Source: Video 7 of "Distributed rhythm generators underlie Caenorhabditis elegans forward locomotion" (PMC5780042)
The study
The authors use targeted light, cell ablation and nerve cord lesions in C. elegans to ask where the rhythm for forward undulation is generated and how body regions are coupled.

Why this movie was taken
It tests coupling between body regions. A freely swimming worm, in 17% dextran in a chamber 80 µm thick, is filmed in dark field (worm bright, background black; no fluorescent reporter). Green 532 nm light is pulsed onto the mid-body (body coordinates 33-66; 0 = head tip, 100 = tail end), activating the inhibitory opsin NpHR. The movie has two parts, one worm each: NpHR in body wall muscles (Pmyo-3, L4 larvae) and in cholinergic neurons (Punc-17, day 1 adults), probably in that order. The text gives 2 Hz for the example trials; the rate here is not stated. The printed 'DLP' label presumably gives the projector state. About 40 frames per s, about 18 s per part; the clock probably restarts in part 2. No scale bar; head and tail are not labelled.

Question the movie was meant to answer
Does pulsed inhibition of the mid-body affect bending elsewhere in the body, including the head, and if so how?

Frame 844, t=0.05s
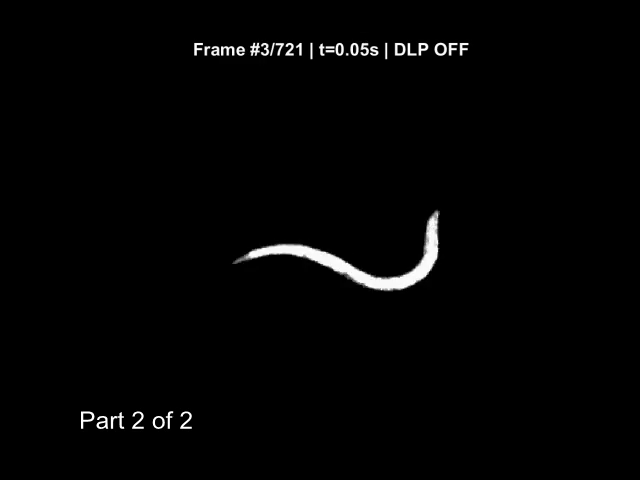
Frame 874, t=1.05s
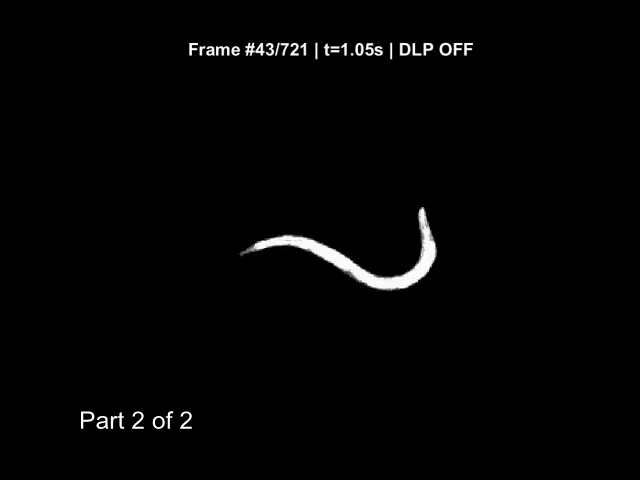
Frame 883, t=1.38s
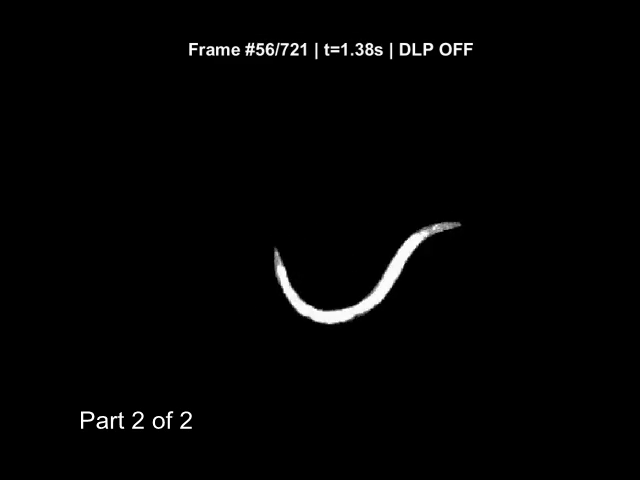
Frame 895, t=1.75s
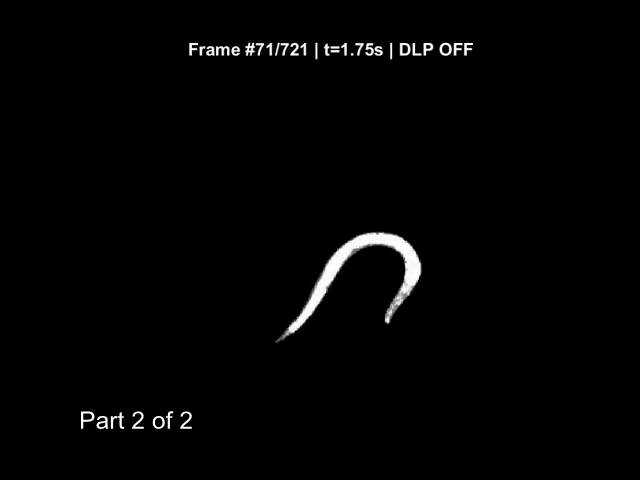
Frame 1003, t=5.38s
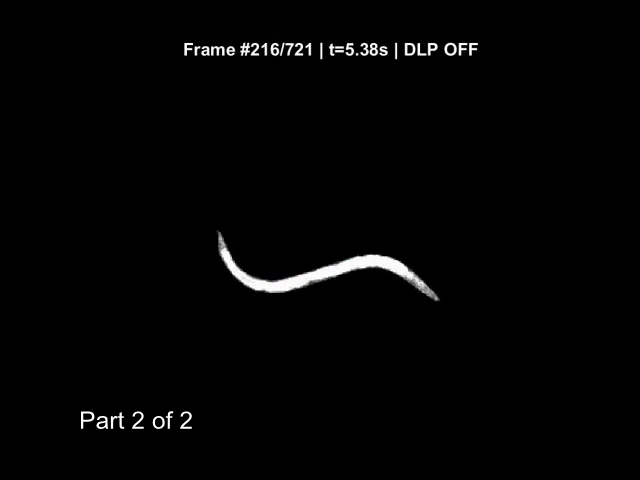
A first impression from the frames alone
The first mid-body pulse freezes the whole neuron worm instead of letting it relax. Seen: the first pulse (about 4.05-4.15 s) arrives just after a head reversal. The body then holds one posture for about 0.3 s, the head bend shallows and re-forms, and the head reverses only near 4.9 s, about twice the normal half cycle. Later pulses never stall it again. Inference: a local loss of drive should slacken the lit third and leave the head free, so arrest of unlit regions suggests a signal that reaches the whole circuit, such as AVB axons or B neuron-AVB coupling. It may also be a strong phase reset that works only at one phase, or adaptation after the first pulse. A spontaneous pause remains possible from one event.

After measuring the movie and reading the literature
First light pulse delays one head swing
In one worm, the first flash that silenced mid-body motor neurons was followed by a head bend that slackened, re-grew and reversed about half a second late, an event the source paper appears to plot; a similar skipped head swing occurs later in a worm where only muscle was silenced.

Cause first: it is untested. No single-pulse, repeated-first-pulse, no-retinal or ChR2-free data exist in these files, and everything below about the first pulse rests on one event in one worm.

Seen: after the first mid-body pulse the neuron worm's head keeps one bend direction from 3.83 to 4.89 s, 1.06 s instead of about 0.51 s. From 4.15 to 4.55 s posture changes at about a third of its earlier rate. A missed head reversal follows 1 of 20 pulses in this worm, the first. No window before or after the pulse train is as slow, so chance is unlikely but not excluded.

It is not a freeze in place of relaxation. Whole-body rms curvature drops from 3.8 to 2.6, the head bend loses more than half and re-forms as pulse 2 begins, and the lit middle unbends. Only the tail holds. Tail and whole body slow as much after some later pulses; only the missed head reversal is special.

Why pulse 1? Not head phase: 0 of 7 later pulses at similar head timing skip. In this worm the mid-body was strongly bent at pulse 1 (5.5) and nearly straight later (median 1.0). But that rule fails in the muscle worm, where 0 of 5 strongly bent pulses skip and the 3 skips of 20 fall on a nearly straight mid-body. So I keep only the broader reading, a phase delay, at 0.6. Adaptation of the head response remains open.

The suggested circuit-wide AVB signal is unnecessary rather than excluded. The muscle worm, whose neurons are not directly silenced, shows similar shallowing and re-growth without reversal after 3 of 20 pulses, though not after its first. One contrast survives: after its first pulse that worm straightens to 31% of its curvature, the neuron worm to about 70%. Incomplete silencing, phase and the ChR2 this strain carries are ordinary candidates.

The source paper appears to plot both events: this one in Fig. 8D(i), the muscle skips in Fig. 8C(i), whose caption notes one head bend per pulse near 13 s. By eye, 1 of 4 plotted worms shows a clearly doubled head bend at the first mid-body pulse. The Discussion states reset almost immediately after the first stimulus. Ji et al. 2021 then measured phase response curves and described the same straighten-then-continue delay.

Conclusion: a real event, most simply an ordinary phase delay, already plotted. A phase response curve for single mid-body neuronal pulses would be useful; this movie gives one point.

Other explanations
1. Circuit-wide arrest through AVB axons or B-AVB coupling (0.08). For: unlit head and tail slow together; rms falls to about 70% in the neuron worm, against 31% (2.9 to 0.9) after the muscle worm's first pulse. Against: partial relaxation; similar skips in 3 of 20 muscle pulses. Those skips come late, not at the first pulse, so this rival is unnecessary, not excluded.
2. Adaptation or NpHR rundown after pulse 1 (0.12). For: 1 of 1 first and 0 of 19 later pulses stall the head, and phase does not cleanly explain it. Against: tail and whole body still slow as much after some later pulses.
3. Spontaneous pause coinciding with light (0.10). For: one event. Against: no 0.4 s window before or after the train is as slow (whole-body minima 18.5 and 21.3 against 9.9).
4. ChR2 co-activation holding tone (0.07): YX127 carries Punc-17::ChR2 as well; 532 nm can weakly excite it (established knowledge). Untested.
5. Video artefact (<0.01): clock, frame number and posture advance.

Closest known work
Nearest: PMC8560089 (Ji et al. 2021, eLife; opened). Same: brief 532 nm inhibition, head straightens then continues the previous bend with a delay; Punc-17::NpHR, Pacr-5::Arch and Pmyo-3::NpHR curves; Fig. 3 supplement 5D measures the anterior after middle muscle inhibition (687 trials; legend read, figure not seen). Different: its cholinergic pulses were single, 0.055 s, on the head region. Left as new: only one mid-body cholinergic pulse in one worm.
PMC5780042 (source; opened): trial apparently plotted, reset stated.
PMC6736843 (opened): posture freeze by activating RIS for seconds; resemblance only.
Leifer 2011 and Wen 2012 were searched for, not retrieved.

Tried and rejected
Mid-body bend at pulse onset as a general rule: fails in the muscle worm (0 of 5 strongly bent pulses skip; 3 skips at nearly straight mid-body). Head phase alone: 0 of 7 matched later pulses skip. Frame repeats: clock and posture advance. Spontaneous pause: no comparable window outside the pulse train. Adaptation: tail and whole body still slow later, but head adaptation is not excluded. First mid-body pulses elsewhere: Videos 1-2 have only anterior or neck light; Video 3 not tracked. An index error stopped one script; the remaining parts were rerun.

